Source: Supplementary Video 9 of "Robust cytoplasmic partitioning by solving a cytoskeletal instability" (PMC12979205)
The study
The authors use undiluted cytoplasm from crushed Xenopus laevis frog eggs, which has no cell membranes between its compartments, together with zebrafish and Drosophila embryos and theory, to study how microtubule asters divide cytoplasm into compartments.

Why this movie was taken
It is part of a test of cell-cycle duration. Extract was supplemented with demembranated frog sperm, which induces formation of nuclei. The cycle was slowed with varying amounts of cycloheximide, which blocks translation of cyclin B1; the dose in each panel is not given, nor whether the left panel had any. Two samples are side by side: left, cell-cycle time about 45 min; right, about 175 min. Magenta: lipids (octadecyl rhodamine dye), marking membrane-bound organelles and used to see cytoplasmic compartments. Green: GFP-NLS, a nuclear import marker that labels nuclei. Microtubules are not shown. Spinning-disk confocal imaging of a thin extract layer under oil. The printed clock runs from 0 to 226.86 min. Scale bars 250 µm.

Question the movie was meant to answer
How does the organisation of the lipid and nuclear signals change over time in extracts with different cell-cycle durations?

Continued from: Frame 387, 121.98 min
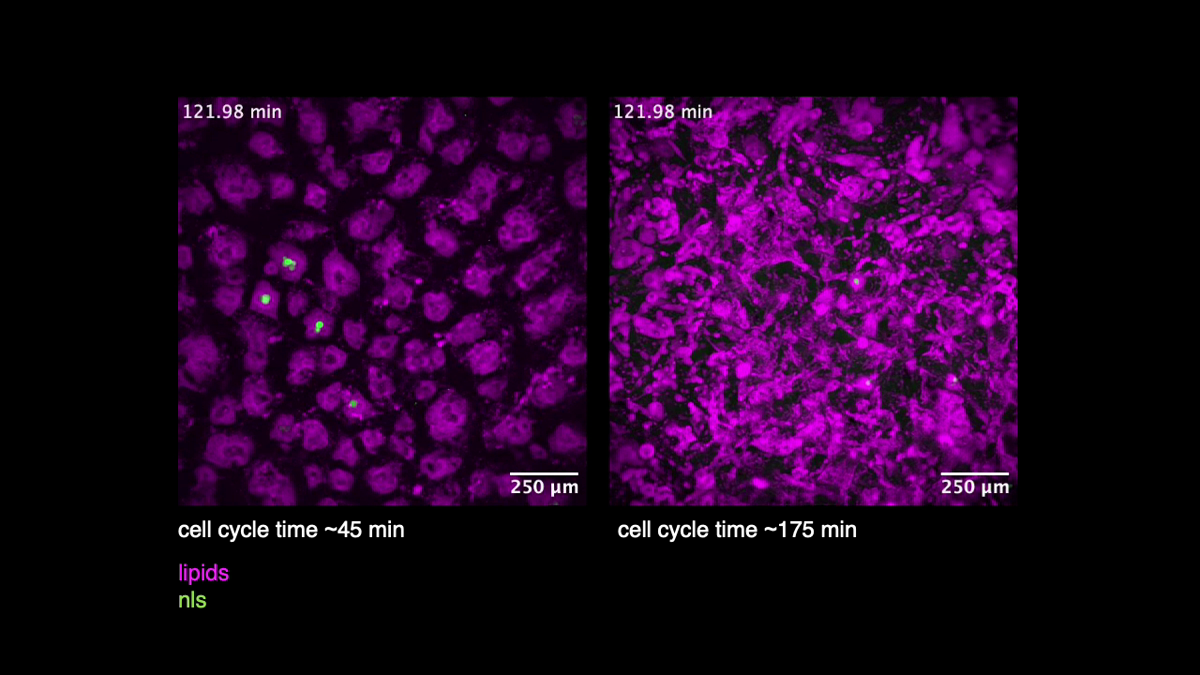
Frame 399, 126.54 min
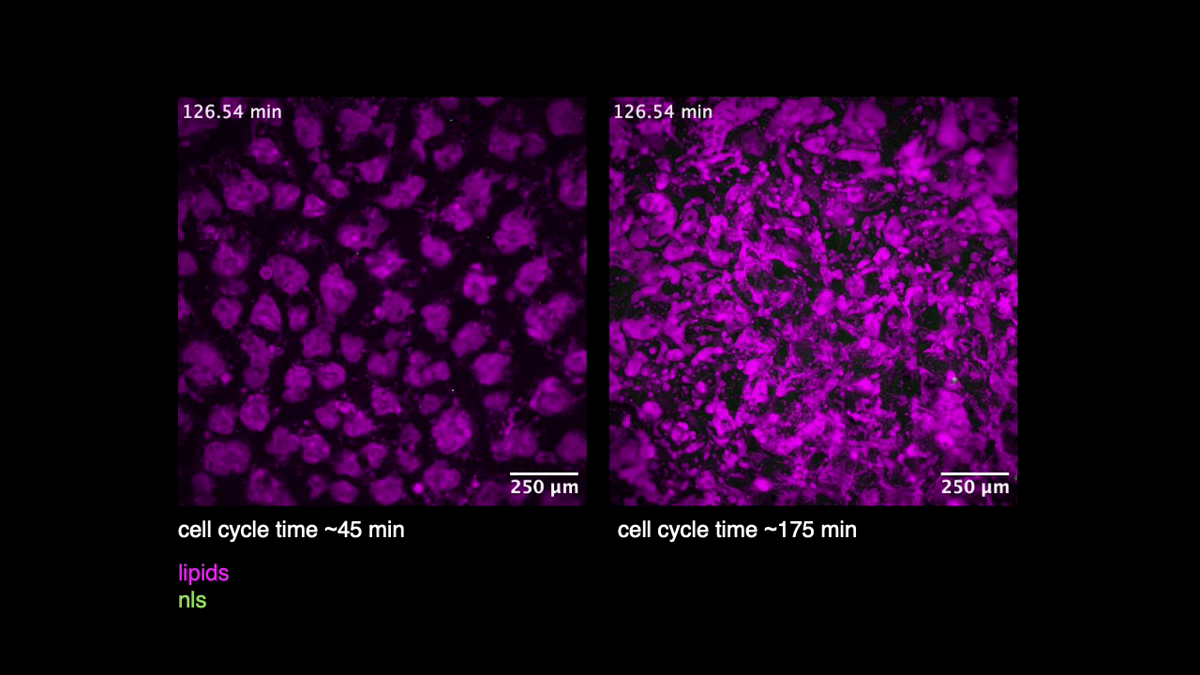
The fast extract completes mitotic entry. Its last four GFP-NLS-positive sites empty between 122.0 and 123.1 min, and none refill by 126.5 min, so envelopes are probably open throughout the field. The loosened lipid patches barely move. Membrane around the former nuclei therefore keeps its compartment identity while import is off, perhaps held by short mitotic asters and spindles or simply by slow diffusion of large organelles. Some broad dark centres become smaller or less distinct, possibly as spindles reorganise or membrane fills in, but no clear paired lobes mark exit yet.

The slow extract moves further towards a change of state. Its flaky network rounds into beads, rings and worm-like clumps, most clearly on the side away from the remaining nuclear spots, while finer network persists elsewhere. Visible GFP-NLS points fall from about three to one. Together these changes strengthen the case for a staggered mitotic entry with weakening microtubule transport, though nuclear failure or passive membrane coarsening remains possible.

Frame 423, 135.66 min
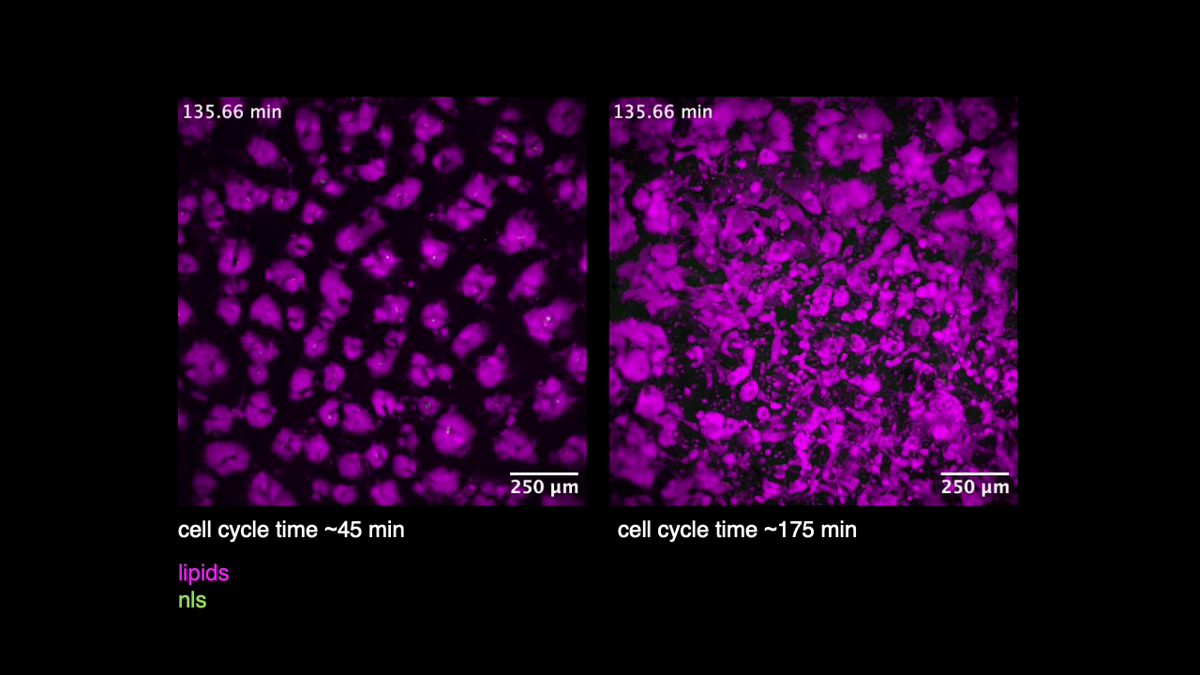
The slow extract now gives its best evidence yet for a staggered passage through mitosis. Beading spreads into the remaining fine interior network, and the last earlier GFP-NLS point, still visible at 133.4 min, is gone by 135.7 min, just as the membrane around it rounds up. Meanwhile, toward the edges where beading began, membrane gathers into broad, smoother patches with clearer borders, and inside one of them GFP-NLS emerges from about 132 min and strengthens. Some regions are therefore probably exiting mitosis, with regrowing asters collecting organelles and a nucleus resuming import, while others are only entering. With so few nuclei, drift into focus or coarsening remains possible. The new patches are large and uneven, so order is only partly restored.

The fast extract exits mitosis on schedule. From about 129–131 min its patches condense and brighten into lobes, many split by dark clefts, and the spaces between them clear. GFP-NLS returns at one site by 133.4 min and at many by 135.7 min, roughly 45 min after the previous restart. Membrane gathering again precedes import.

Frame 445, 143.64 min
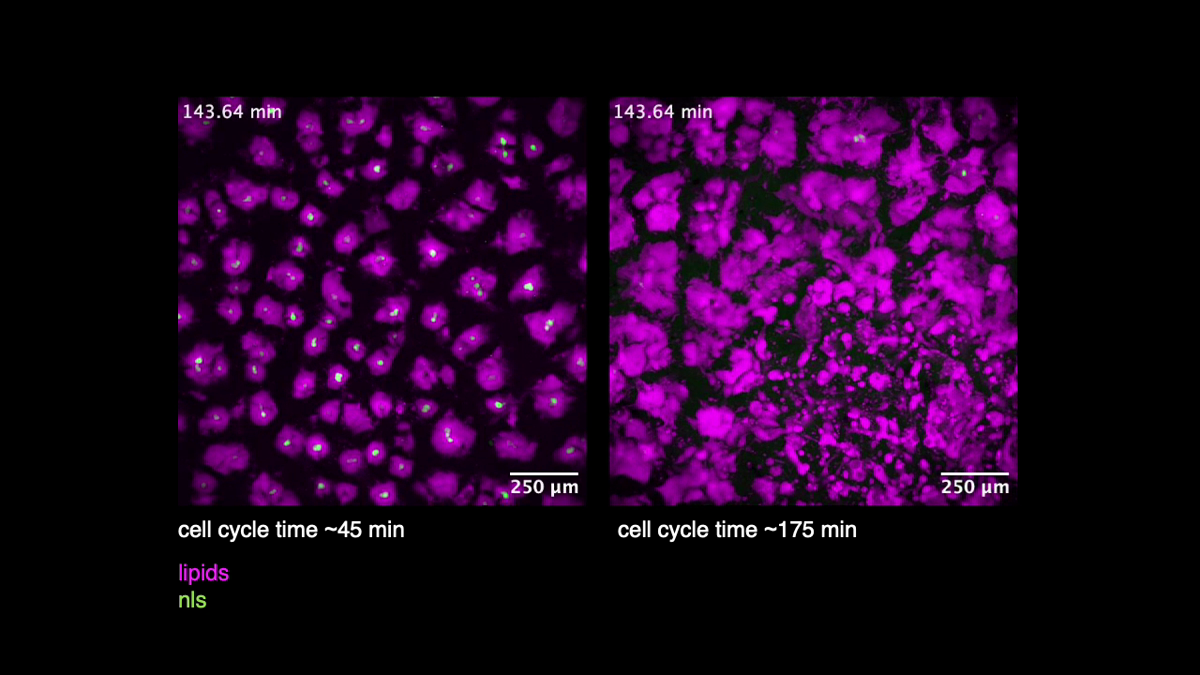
The slow extract rebuilds compartments region by region, which strengthens the case for a staggered mitotic exit. Broad membrane patches, many about 200 µm across, sharpen along the edges where they first appeared, and the front then advances inward at roughly 25–45 µm/min. It follows the same path as the earlier beading front, about 17 min behind it, as expected if each region leaves mitosis in the order it entered. Strands and clumps between patches are drawn in, leaving organelle-poor borders by 142–144 min. The far interior stays beaded, so it has probably not yet exited. Regrowing asters and dynein would explain this gathering better than passive coarsening, which should not produce an advancing front of separated patches.

The first GFP-NLS site persists, a second appears by about 138–139 min, and about five are present by 143.6 min, all in patches near the edges, so import is restarting there too. Most patches still lack visible nuclei; either import lags, or asters are organising membrane without them. The patches remain uneven and several seem fused, so the reset restores borders but not the original spacing.

In the fast extract, import spreads to most compartments and nuclei brighten, while cleft lobes round into single foci: its third ordered interphase seen here.

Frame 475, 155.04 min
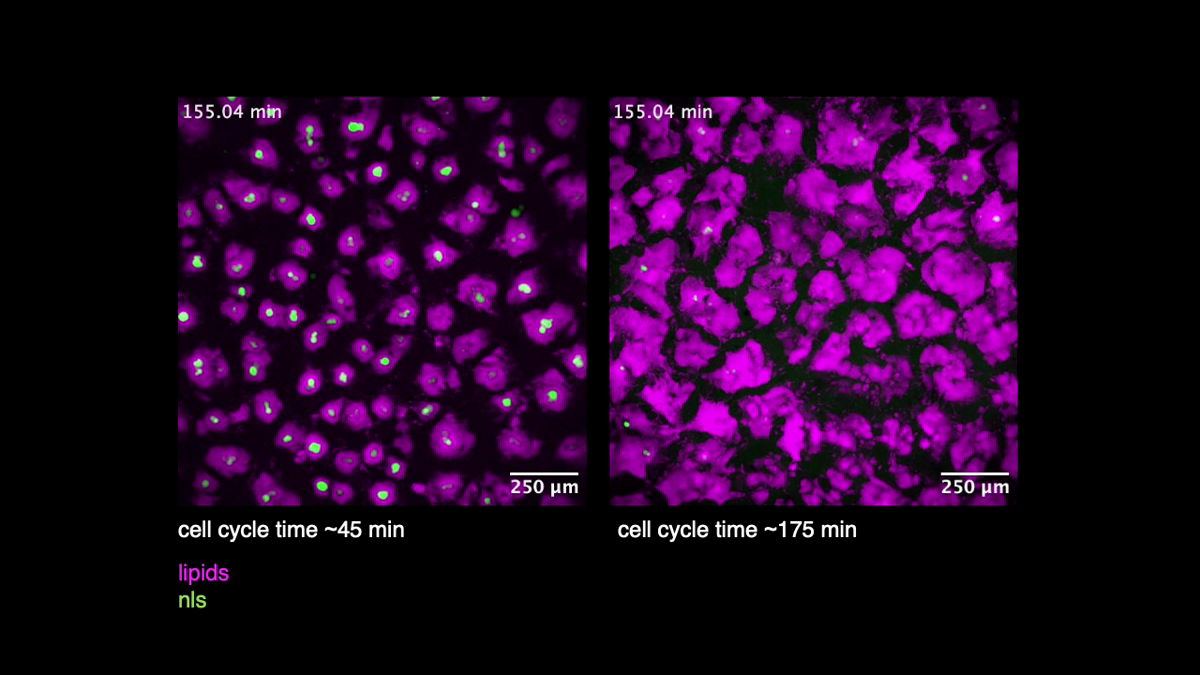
The slow extract carries its mitotic exit through to the interior, so separate compartments now fill most of the field. The front of membrane gathering advances a few hundred micrometres in about 11 min. Ahead of it, beads and worm-like fragments shrink by 150 min to a hazy band, and by 155 min most have been drawn into patches, often 150–200 µm wide with cleared borders. Regrowing asters and dynein probably do this, with the cycle state changing at different times across the cytoplasm. Its pace is close to the 32 µm/min reported for microtubule regrowth fronts at mitotic exit in other frog extracts (PMC7755385). Some patches remain fused or curved, and the last region to switch is still fragmented.

GFP-NLS now marks about 18 sites in more than a dozen patches, up from about five, mainly in regions that gathered membrane earlier, so import again follows membrane. At least some nuclei therefore survived the earlier signal loss, making permanent nuclear failure unlikely as its general cause. Many patches still show no nucleus.

In the fast extract, interphase continues: nuclei swell and brighten while compartments stay in place, without visible envelope breakdown.

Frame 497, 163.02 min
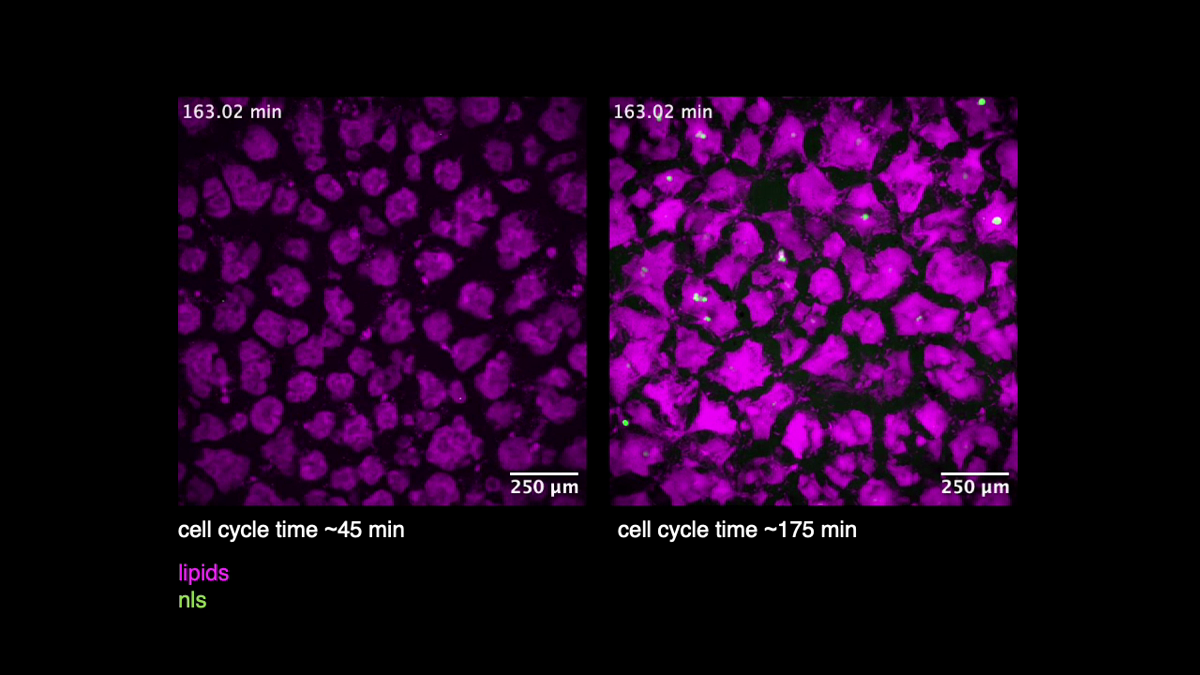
The fast extract enters mitosis for the third time with visible nuclei, and does so quickly. Between about 156 and 160 min, envelope breakdown crosses the field from the side that holds several dim nuclei at 155 min, the side that also led the two previous entries. Only a few GFP-NLS sites remain at 159.6 min, and none by 161.9 min. The interval since the previous entry is about 39 min, down from 45. The time in which most nuclei empty has shortened from about 8 to 5 to 3 min, which suggests either faster spread of Cdk1 activation or better-synchronised compartments. As nuclei empty, foci broaden into patches with dark centres that become less distinct by 163 min, yet compartment positions hold.

The slow extract moves further into its new interphase. Much of the last fragmented membrane condenses into separate patches with wider organelle-poor borders, and many patches become angular or star-shaped, consistent with asters pulling membrane inward. GFP-NLS brightens and appears at additional sites, some clustered, so import continues to follow membrane gathering. Several patches remain irregular or lack visible nuclei.

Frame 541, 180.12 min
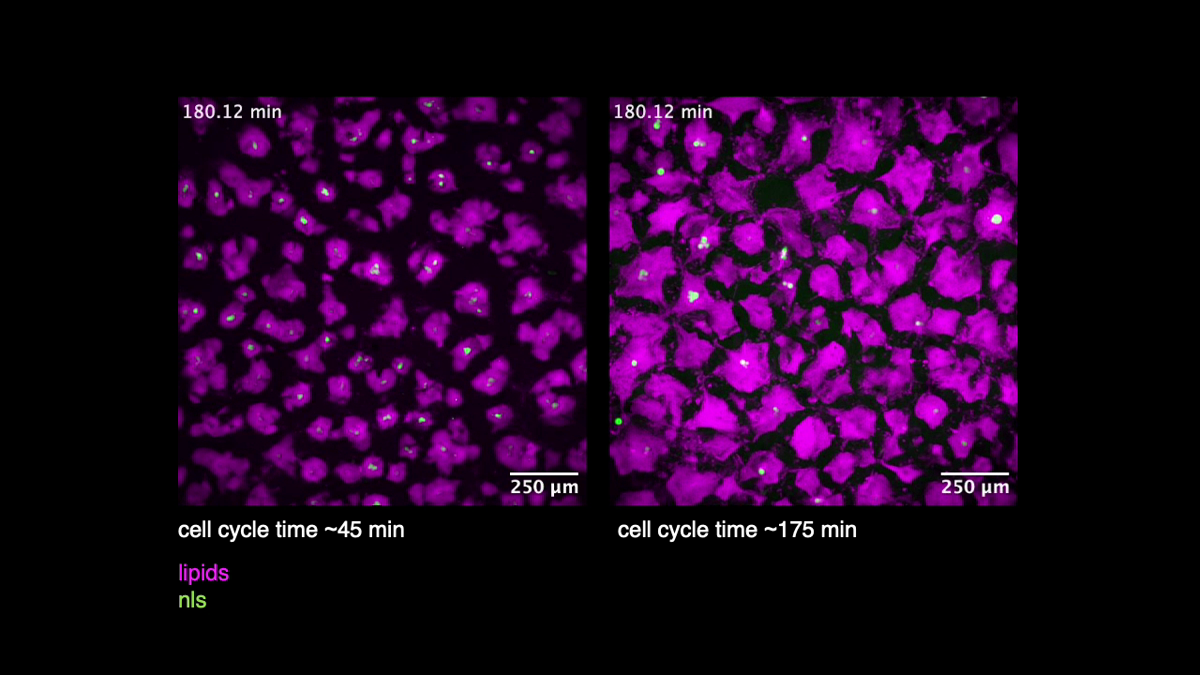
The fast extract exits mitosis and begins another interphase. From about 166–173 min, its hazy patches condense into brighter lobes around dark clefts while the borders clear, as expected if regrowing asters gather organelles. GFP-NLS first returns at about 173 min, is present in many compartments by 176.7 min and in most by 180 min. That is about 38–40 min after the previous restart, so the cycle is now running somewhat faster than 45 min. Unlike after the first sweep, import shows no clear leading side, although individual nuclei still restart over roughly 10 min. Many foci still have clefts, and compartment positions again survive.

The slow extract remains in its long interphase. Nuclei brighten and new GFP-NLS sites appear, while some clustered nuclei draw closer together, probably through dynein pulling on shared microtubules. Most compartments keep their borders, but they tighten unevenly, and fine membrane strands still bridge some gaps. These may be shared transport tracks that precede fusion, though wholesale coarsening like that of the first interphase has not yet appeared.

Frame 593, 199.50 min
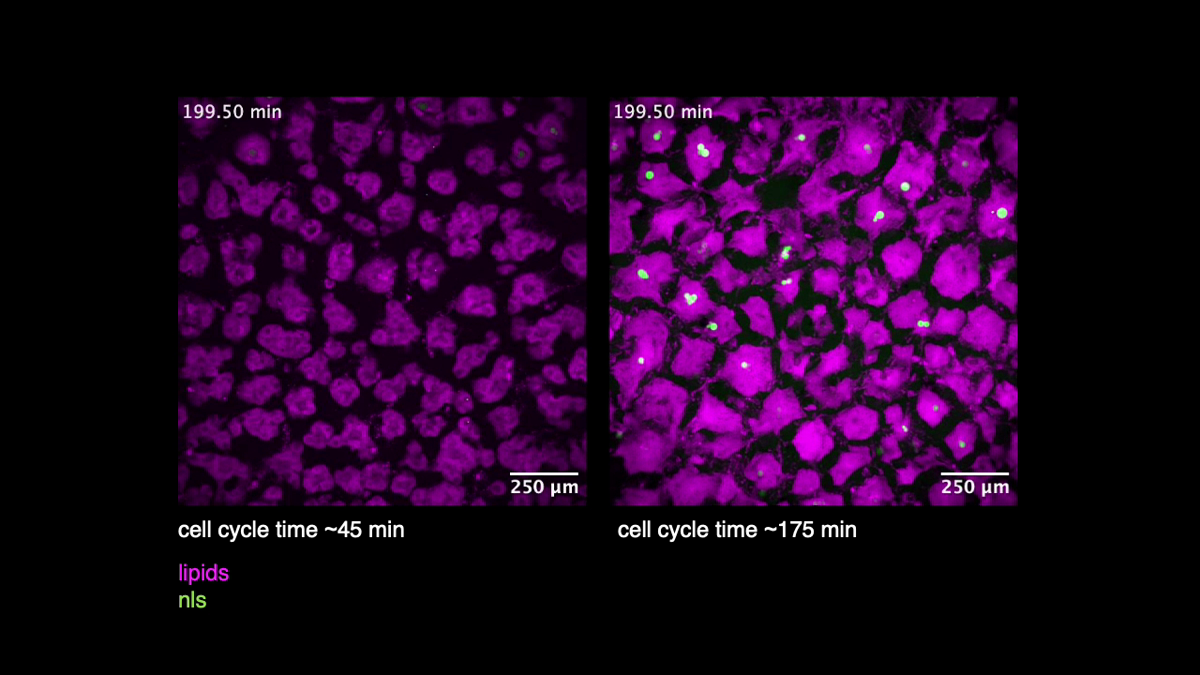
The fast extract finishes importing and enters its fourth mitosis with visible nuclei. Nuclei swell and brighten to about 192.7 min while many cleft lobes round into single foci. By 196.1 min most have lost GFP-NLS, leaving a loaded group toward one edge and a few stragglers; by 199.5 min only faint traces remain there. Most nuclei empty within about 6 min, so sweeps do not keep shortening, and this one runs roughly at right angles to the earlier ones; no fixed pacemaker region therefore sets the order. Entry comes about 38 min after the last, as in the previous cycle and faster than the nominal period. Foci again broaden into dimmer patches with dark centres, probably spindles, and keep their positions.

The slow extract stays in interphase: many nuclei grow and brighten and new sites appear, some paired, although one cluster fades, perhaps by leaving focus. Most patches retain organelle-poor borders, but strands and fused regions bridge several neighbours, and from about 190 min the contrast between patches and borders starts to fall. Aster interactions may be eroding borders locally, without the widespread collapse of the first interphase.

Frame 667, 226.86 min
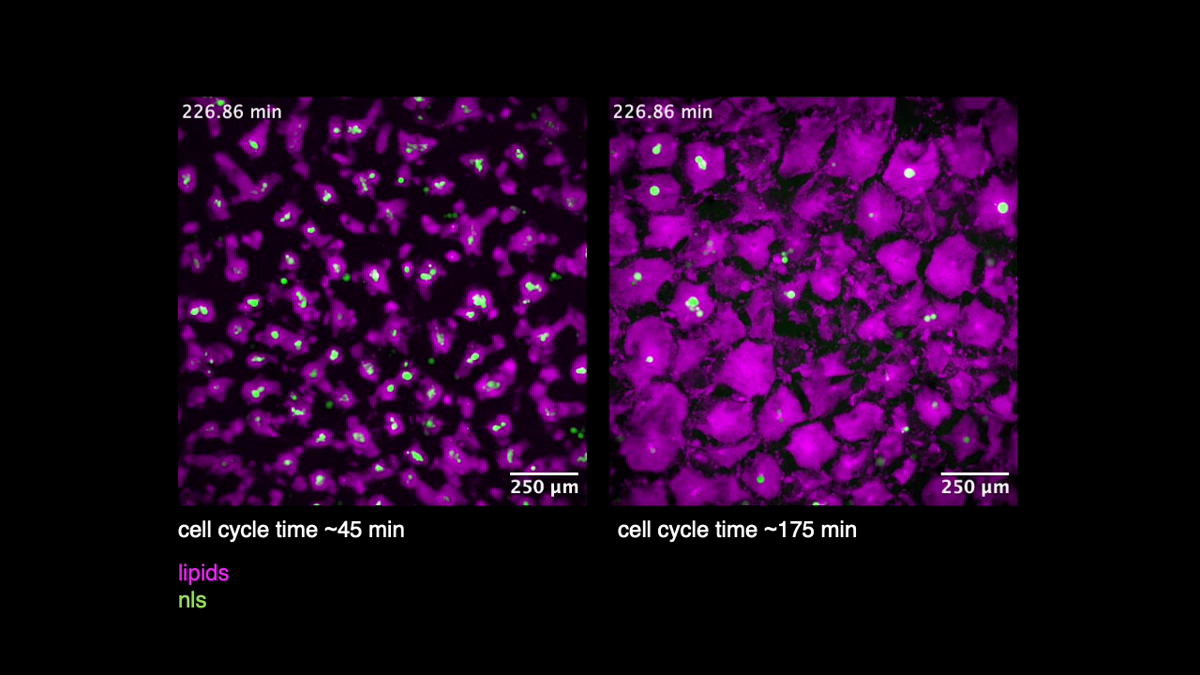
The slow extract is losing compartment order again while still in interphase. Between about 208 and 227 min, many smaller interior patches fray into flakes and puncta that fill former borders, while several large patches keep sharp edges. At one patch border, a nucleus crosses the cleared gap between about 206 and 209 min, enters the neighbouring patch and reaches its three-nucleus cluster by 213 min. The patch it left keeps its outline at first and blurs only later, so the nucleus is captured before the membrane mixes. With no field-wide loss of GFP-NLS, mitosis is an unlikely cause, though a few nuclei dim, perhaps by rupture or leaving focus. More likely, prolonged contact lets some asters invade neighbours and capture their nuclei and then their membrane; in interphase-arrested extract from the same study, invading asters likewise relocate nuclei and lipids.

The fast extract exits mitosis and rebuilds its compartments. Membrane condenses into cleft lobes by 204–209 min; GFP-NLS returns from about 211 min, some 37–38 min after the previous restart, then brightens almost everywhere. Foci stay separate, though some are elongated or linked. Frequent mitosis therefore probably resets asters before border erosion spreads; different starting states and cycloheximide's other effects remain caveats.

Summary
Asters in this cell-free cytoplasm probably gather organelles inward through dynein, leaving lipid-poor borders, while Cdk1 cycles open nuclei and remodel the asters. The fast extract disperses its first membrane pattern at about 18–25 min, then rebuilds compartments and imports GFP-NLS from about 34 min. Its nuclei empty in sweeps at about 67–80, 117–123, 156–161 and 193–199 min, with the interval shortening from about 45 to 38 min. After each sweep, membrane condenses first and import returns later, at about 87, 133, 173 and 211 min. Foci loosen in mitosis but largely keep their positions.

The slow extract begins with rounded foci, and its lipid rings break up by 16 min, soon after import starts. An irregular network then persists for about 90 min, while GFP-NLS becomes sparse. From about 100–110 min membrane beads at the edges, and beading spreads inward until about 135 min. Broad patches follow along the same path about 17 min later, filling most of the field by 155 min as import returns: probably a staggered mitosis. During the second long interphase, border contrast falls from about 190 min and many interior patches fray by 208–227 min.

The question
Short cycles go with compartments that are repeatedly rebuilt and stay separate; long interphase goes with fusion and loss of borders. The fast extract still has distinct, nucleus-containing foci at 69.54, 155.04 and 226.86 min, despite loosening at 121.98 min. The slow extract has foci at 0 min, a disordered network at 69.54 and 121.98 min, separated patches at 155.04 min, and partial interior disorder at 226.86 min, although several patches keep sharp borders.

The movie answers the descriptive question clearly, but the causal one only partly. Each condition has one sample, starting states differ, microtubules are unseen, and cycloheximide blocks other protein synthesis too. The slow extract's first loss of order comes within about 15 min of import, so duration alone may not explain it; the second, after borders had been rebuilt and held for tens of minutes, is the better test.

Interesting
First, compartments in the fast extract split into cleft lobes after mitosis, yet foci return to about 80, as before. In a companion recording, lobes sit over sister asters and later round into shared foci. I am confident of the clefts and fairly sure of re-fusion. Tracking labelled centrosomes and microtubules, with or without dynein inhibition, would test it.

Second, membrane gathers before import returns, and many slow-extract patches show no nucleus at 155.04 min. Asters may organise compartments without import-competent nuclei. The order is well supported in the fast extract; absence of nuclei is uncertain because they may lie out of focus. Image DNA and centrosomes through the full depth, and block import.

Third, mitosis crosses the slow extract as fronts of beading and then gathering at roughly 25–45 µm/min, of the order of reported mitotic waves (about 54 µm/min at entry, 32 at exit; PMC7755385). In the fast extract, most nuclei across a similar field empty within 3–8 min, too fast for one such wave. Other work links longer cycles to slower, trigger-like waves and shorter ones to faster sweep waves (PMC7314552), so both regimes may be present here. I am confident of the fronts, not their mechanism. A Cdk1 activity sensor, plus a physical barrier across the front's path, would test it: a barrier should stop a trigger wave but not preset timing.

